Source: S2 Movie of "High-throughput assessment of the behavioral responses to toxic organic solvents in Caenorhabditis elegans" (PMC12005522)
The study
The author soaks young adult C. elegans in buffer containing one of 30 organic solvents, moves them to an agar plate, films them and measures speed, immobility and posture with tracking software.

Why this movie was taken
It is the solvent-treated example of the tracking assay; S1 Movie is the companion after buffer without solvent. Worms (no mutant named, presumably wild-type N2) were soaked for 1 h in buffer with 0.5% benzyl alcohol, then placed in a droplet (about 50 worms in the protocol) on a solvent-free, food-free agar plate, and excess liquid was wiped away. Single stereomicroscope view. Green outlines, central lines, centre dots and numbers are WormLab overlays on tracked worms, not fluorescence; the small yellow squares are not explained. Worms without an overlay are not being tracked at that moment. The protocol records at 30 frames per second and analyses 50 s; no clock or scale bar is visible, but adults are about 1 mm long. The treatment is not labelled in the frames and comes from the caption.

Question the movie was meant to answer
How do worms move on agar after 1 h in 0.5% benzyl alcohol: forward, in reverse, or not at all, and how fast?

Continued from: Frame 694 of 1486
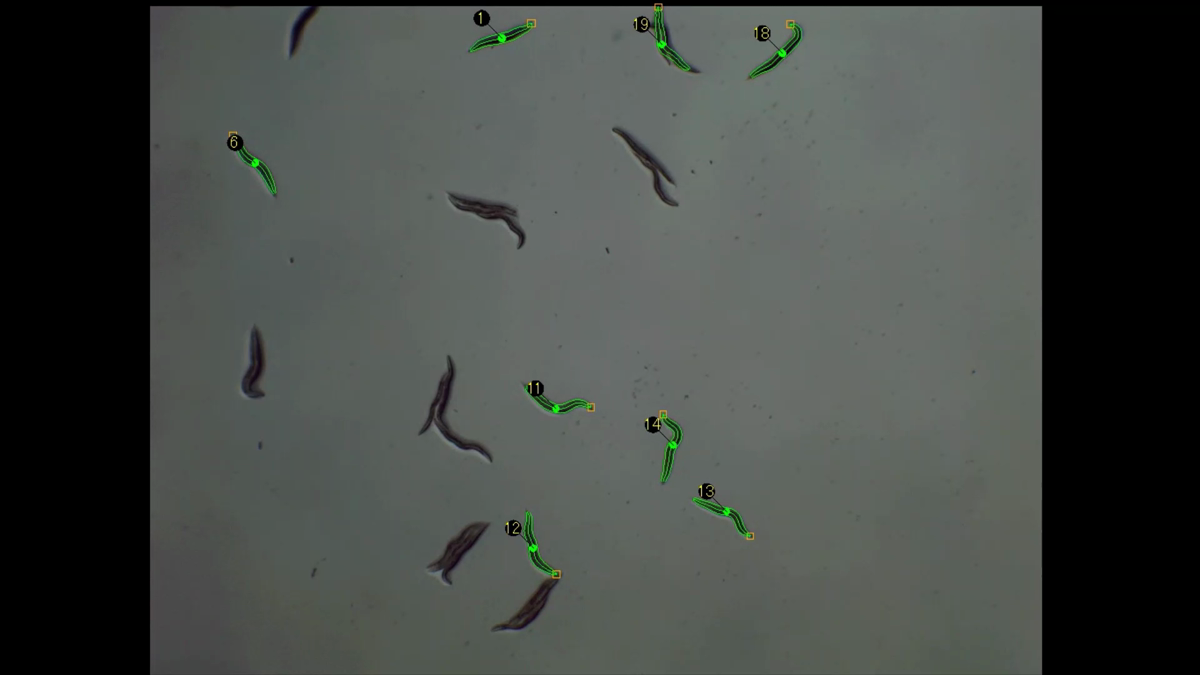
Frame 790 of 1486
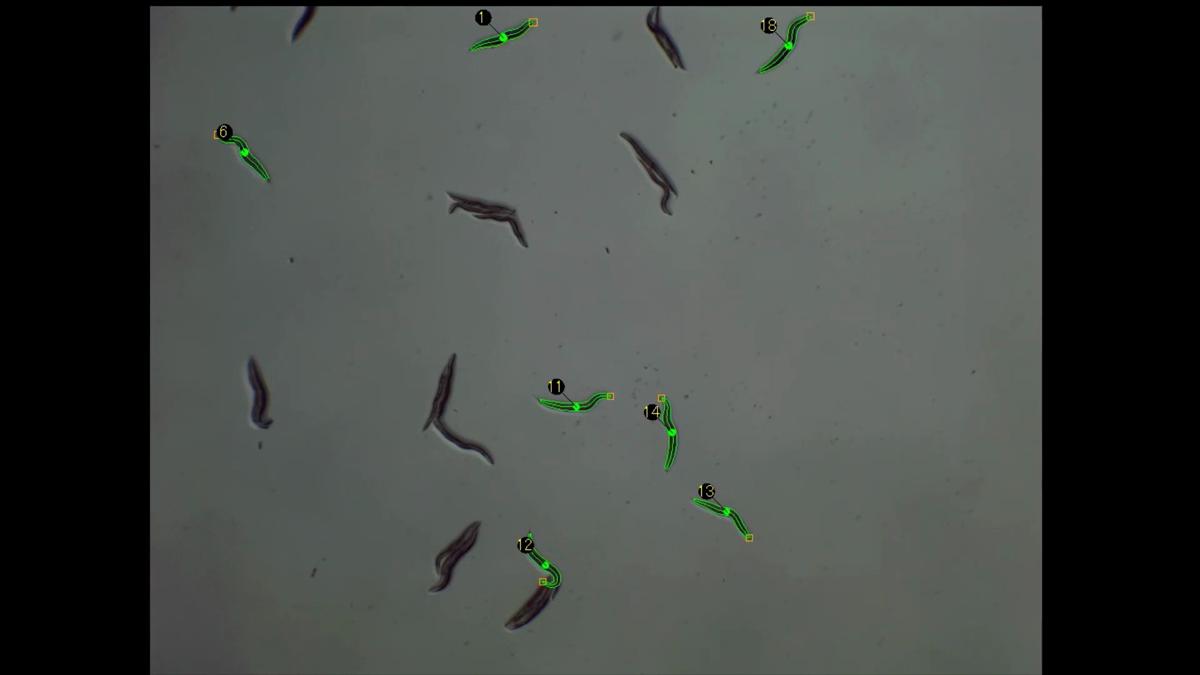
Contact with a bundle slows worm 12 without stopping its motor programme, and within the interval forward drive returns. Its body hardly moves for about 1.6 s; then it advances 0.24 length in the next 1.6 s, near 0.15 mm/s. Its front bends around the tip of the bundle and slides down the far flank, where its dark end shows beyond the outline; the sharp hook in the outline is a tracking error where the bodies overlap. Liquid probably helps hold the front against the flank, though head muscle bending could also have steered it there. No reversal follows the contact; a soft, glancing touch may simply be too weak to trigger one.

Worm 11 speeds up to about 0.08 mm/s as its front swings nearly crosswise and then relaxes, showing again that its rate fluctuates. Worm 18's previously fixed rear now follows its front by about 0.15 length, so trunk propulsion has resumed. Worm 6 moves near 0.07 mm/s and 14 near 0.05; 1 and 13 barely move.

One untracked pair travels about 0.4 length together, its leading ends flexing and briefly parting. Worm 19 loses its outline beside its neighbour while ends there keep bending. Tracked speeds therefore omit active animals.

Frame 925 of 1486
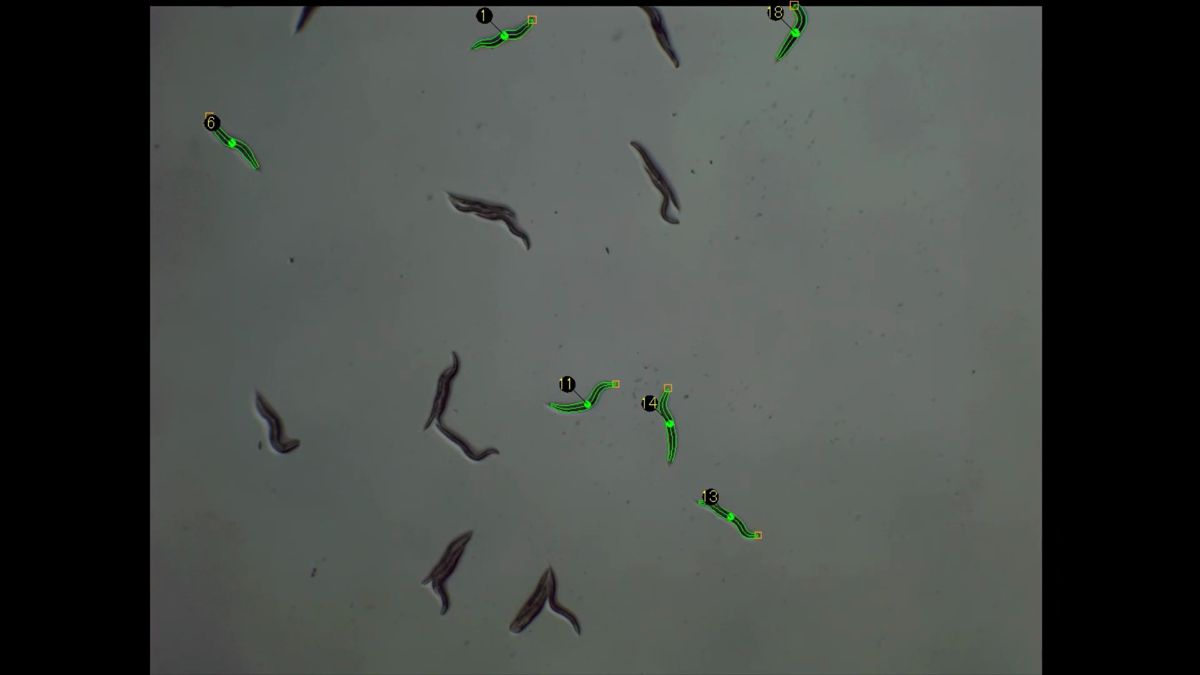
Head bending and trunk progress come apart again in worm 11, while several bundled worms still generate useful thrust. Over about 4.5 s, worm 11's front bends nearly crosswise and then relaxes forward, but its rear advances only about 0.12 length, near 0.03 mm/s. Head muscles are therefore contracting strongly, so weak relay through B-type motor neurons and trunk muscle is a plausible limit, though slipping or pausing could contribute.

By contrast, one untracked pair advances about 0.45 length, near 0.1 mm/s, its leading ends flexing and briefly separating. Another bundle creeps forward as one front swings across and protrudes.

Worm 12 crawls on past its bundle: the front that slid along the flank swings outward, away from the other bodies, while its rear follows by about a third of a length in the first 3 s, near 0.1 mm/s. Its muscles therefore partly overcome the pull of the liquid, yet the tracker, which loops its outline across the overlap, drops it. Worm 18 advances about 0.06 mm/s as its front reaches the field edge; 6 is near 0.05. Worm 14 slows to about 0.02, and 13 creeps similarly while its front bend reverses. Worm 1 does not travel. No reversal is clear.

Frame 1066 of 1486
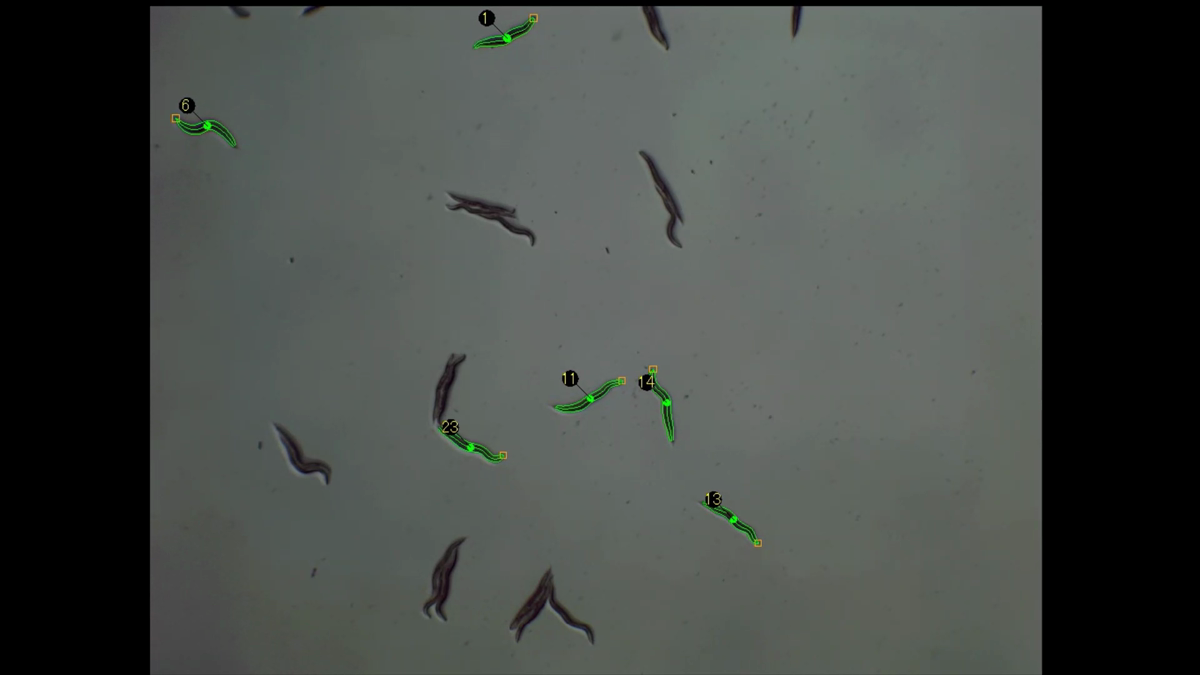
Worm 6 has restored trunk propulsion along with a turn, so slow crawling here still does not mark a lasting deficit. Its front swings sharply aside about midway through the 4.7 s, the bend passes back to midbody, and the rear follows by about 0.4 length, near 0.08 mm/s. B-type motor neurons are probably relaying the bend. Worm 18 leaves the field at a similar rate, and 14 recovers to about 0.05.

An untracked pair advances about 0.4 length while its fronts swing aside, straighten and swing again, roughly 3.5 s per cycle. The two bodies bend together; in other nematode studies contact can couple undulation, so shared liquid and stretch feedback could explain this.

Worm 23, newly tracked, swings its front across and back while its rear stays against a bundle, so adhesion may limit its travel. Worm 11 advances barely 0.06 length without such contact, leaving weak trunk drive or pausing possible. Worms 1 and 13 straighten slightly but barely travel. No reversal is clear.

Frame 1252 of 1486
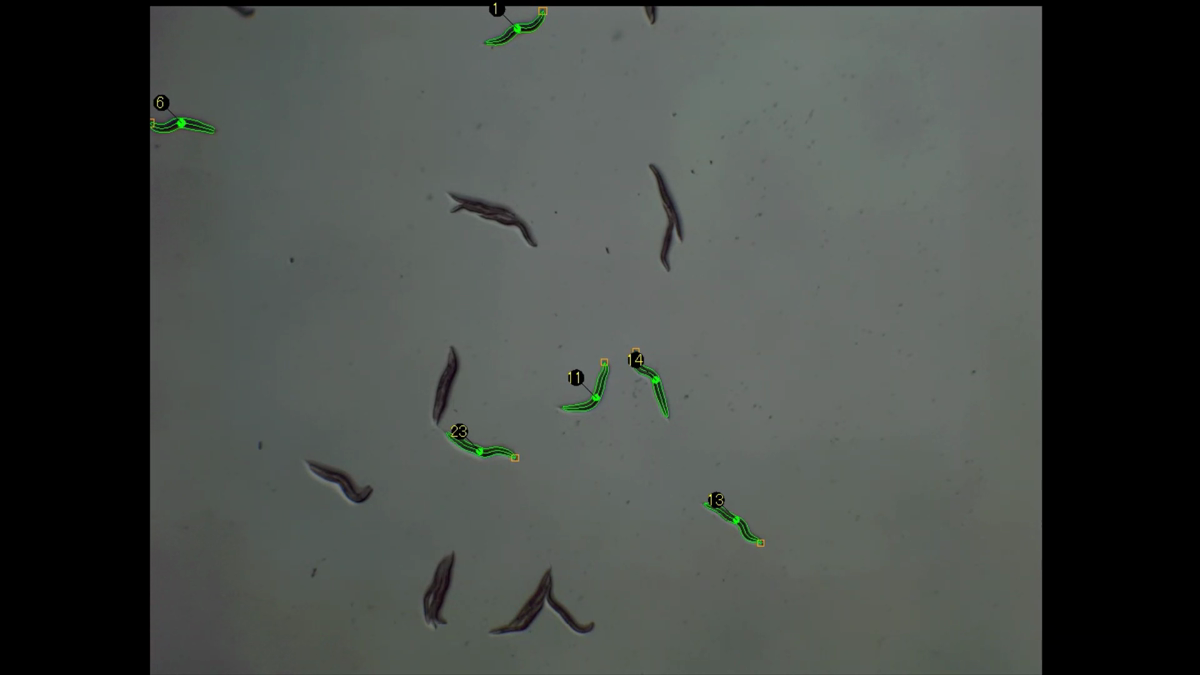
Worm 1, stationary in every earlier note, now slides its whole body forward, so even the stillest tracked animal was not lastingly paralysed. Over about 6.2 s its rear and front both advance about 0.17 length, near 0.03 mm/s; drug washout or the end of a long pause could both explain this.

Worm 23 curls its front sharply, straightens it ahead, and its rear begins drawing away from the bundle as the body gains about 0.15 length. Contact may therefore slow it, but does not fully hold it. Worm 11 forms a similarly deep front bend without such contact, and that bend persists near midbody while its rear gains under 0.1 length. Slow bend relay or pausing fits this better than weak contraction.

Worms 6 and 14 each advance about 0.35 length, near 0.06 mm/s, and an untracked pair about 0.65, near 0.1 mm/s. Worm 13 mostly re-bends its front. No reversal appears.

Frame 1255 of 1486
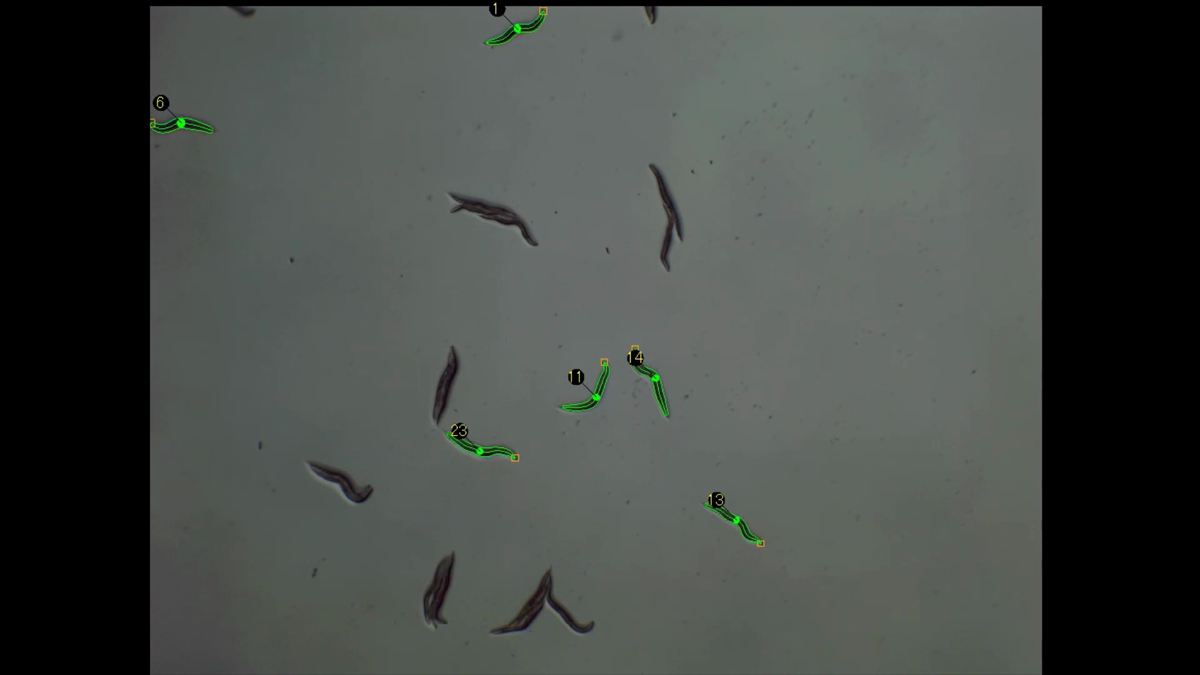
The worms' motor circuits show no resolvable change here, because only about 0.1 s has passed. That is roughly 3–4% of the 2.5–3.5 s bending cycles seen earlier, and even a worm crawling at 0.1 mm/s would advance only about 0.01 body length. Worm 14's outline shifts slightly forward, which fits its continuing crawl but is too close to outline jitter to give a speed. The untracked pair keeps its hooked front and its place. Worm 11 keeps its deep midbody bend, and 1, 13 and the other bundles hold their postures. No animal twitches abruptly, but stillness this brief cannot separate slow crawling from pausing or paralysis.

Worm 23's fine tail tip extends beyond its outline to the end of the neighbouring bundle, so my earlier reading that its rear was drawing away needs tempering: it may still be in contact, with liquid adding drag.

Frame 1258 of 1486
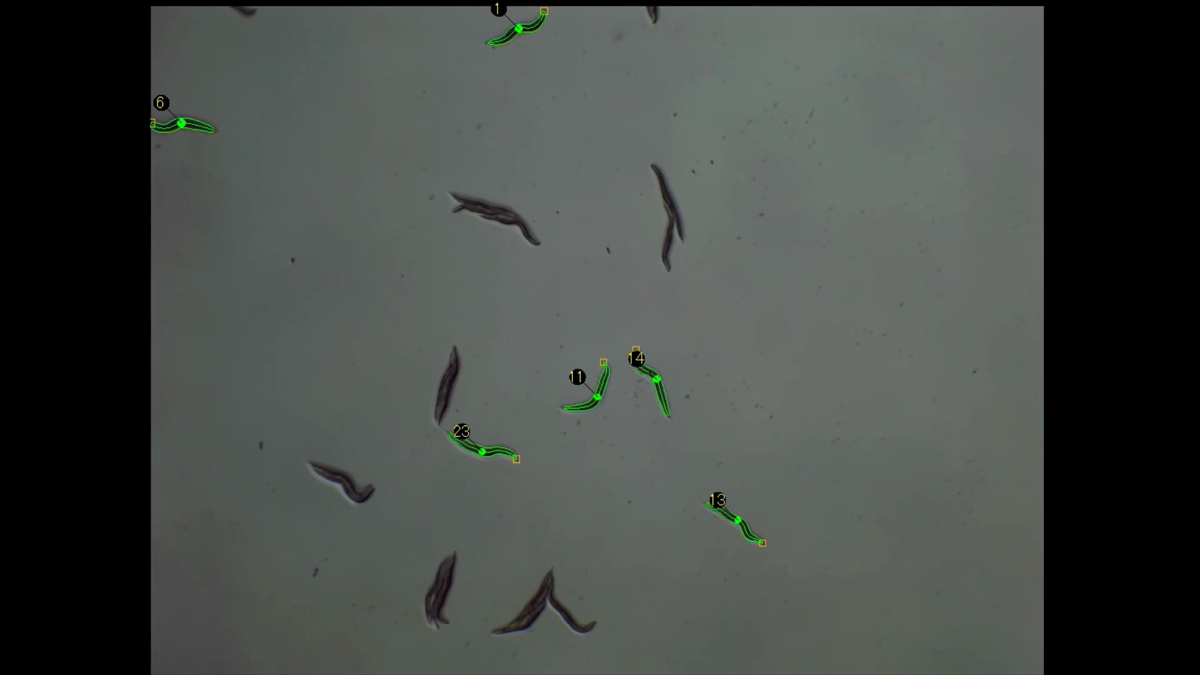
The motor circuits again show no resolvable output, because only about 0.1 s has passed, some 3-4% of the slower bending cycles measured earlier. Every worm appears to slide slightly the same way, but specks on the agar and the field edge shift with them, so this is image movement, not crawling. Against those specks, worm 11 keeps its deep midbody bend, worms 1, 6, 13, 14 and 23 keep their postures, and the bundles stay closed.

Body-wall muscle is probably holding or slowly changing these bends, but so short a sample cannot tell a slow wave from a pause or paralysis. It does show no sudden twitch, recoil or reversal. Worm 14's outline settles partly back, so its small forward shift in the last note was at least partly outline jitter and should not count as evidence of crawling.

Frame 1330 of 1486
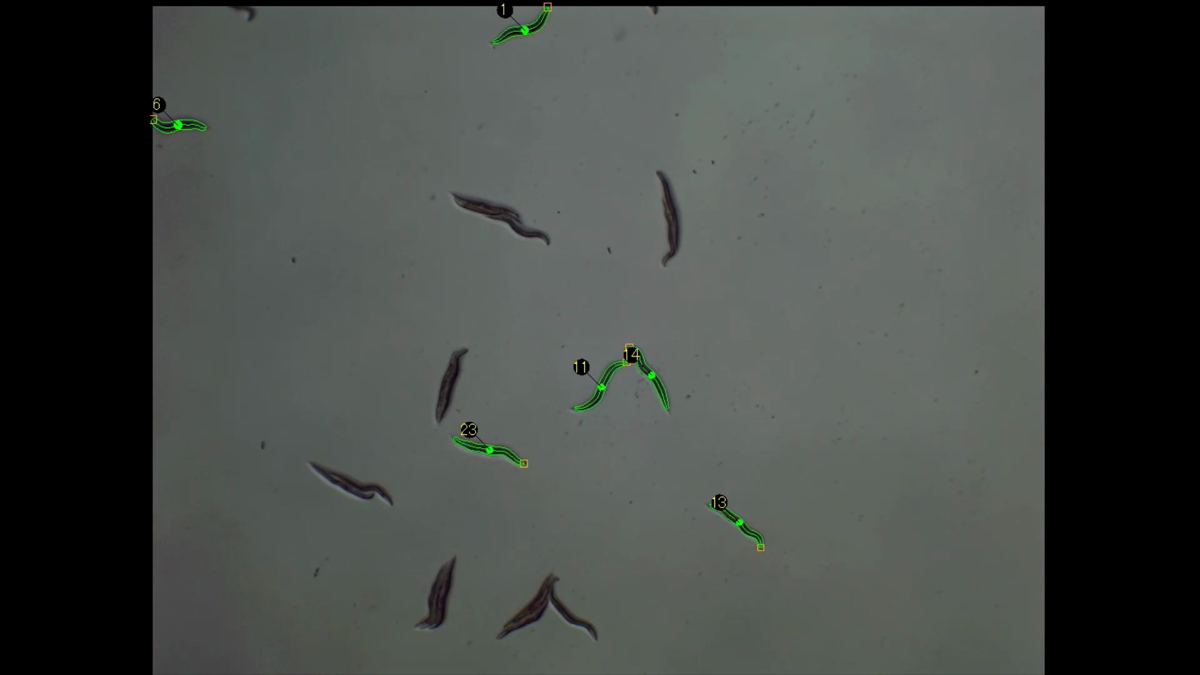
Worm 11's stalled wave has moved on, so its deep bend was slow relay or a pause rather than a locked body. For about the first 1.2 s its front keeps curling to the same side; it then swings nearly crosswise the other way within about 0.8 s. The older bend shifts rearward, leaving an S shape, as the body advances roughly 0.15 length, near 0.06 mm/s. Head motor neurons probably reversed the bend, with B-type neurons now relaying the old one. Its front reaches worm 14's, with no withdrawal so far.

Worm 6 keeps a similar pace, worms 14, 23 and 1 move at about 0.03–0.04 mm/s, and 13 barely travels. Worm 23's rear clears its bundle a little, so adhesion is not holding it fast.

In one bundle, splayed ends close together within about 2 s, probably by capillary zipping. The hooked pair straightens and extends its fronts while its rear stays put, showing active muscle without shared travel.

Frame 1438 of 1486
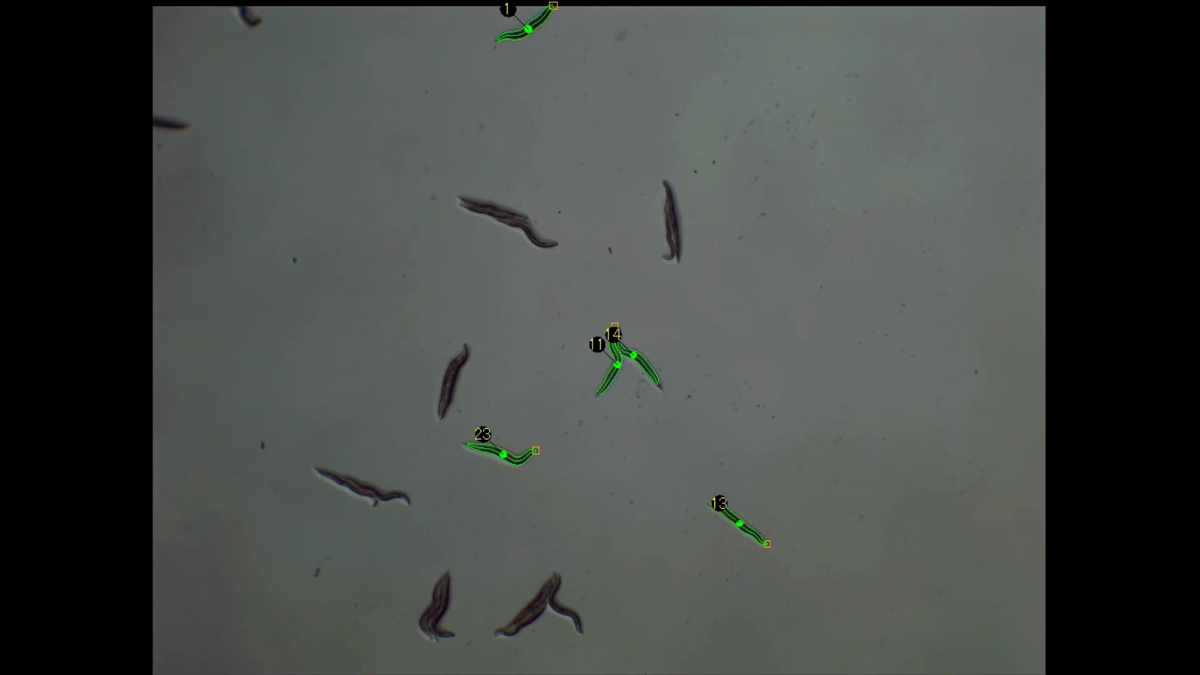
Worms 11 and 14 meet head to head and keep crawling, their fronts turning together rather than withdrawing. Over 3.6 s both fronts curl to the same side, then straighten side by side, while their rears follow by about 0.3 length, near 0.09 mm/s in each. For worm 11 this confirms that its trunk relay has recovered. Liquid between the cuticles probably helps align the fronts, though touch-guided bending could contribute. The missing reversal could mean that the solvent dulls ASH-to-AVA signalling, but such soft side contact may not be an adequate test.

Worm 23's front bends to the opposite side and its rear advances about 0.15 length; worm 6 crawls partly out of the field, so losing its outline is not stopping. Worm 13 re-bends its front without travel, and worm 1 barely moves.

In one untracked pair, one worm's front slides past its partner's as it undulates, so capillary contact allows shear between bodies.

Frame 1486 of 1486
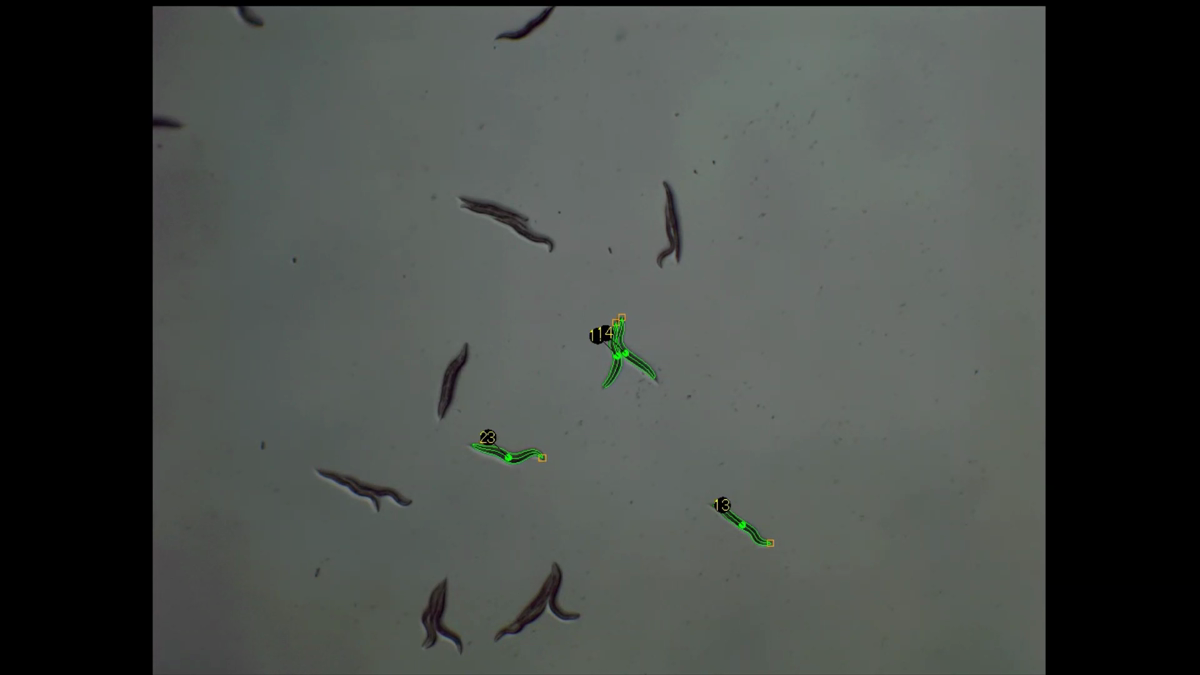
Forward motor drive persists to the end of the recording. Worm 23's front bends to the opposite side while its older bend stays nearly fixed on the agar and slips rearward along the body, advancing it about 0.08 length in 1.6 s, near 0.05 mm/s. Worms 11 and 14 keep sliding forward with their fronts aligned, near 0.07–0.1 mm/s. Worm 13 re-bends its front but barely travels, and worm 1 loses its outline as its front reaches the field edge, not because it changed state.

In the bundles, one worm uncurls its front outward, and a splayed worm slides along its neighbour by about 0.15 length, so muscle is still working against the liquid.

Over about 50 s, these treated worms crawled forward or stayed in place, mostly below 0.15 mm/s. The only clear reversal was worm 6's short, slow one at the start. Intermittent, slow trunk drive fits this better than lasting paralysis, though only the untreated companion can show how much is due to the solvent.

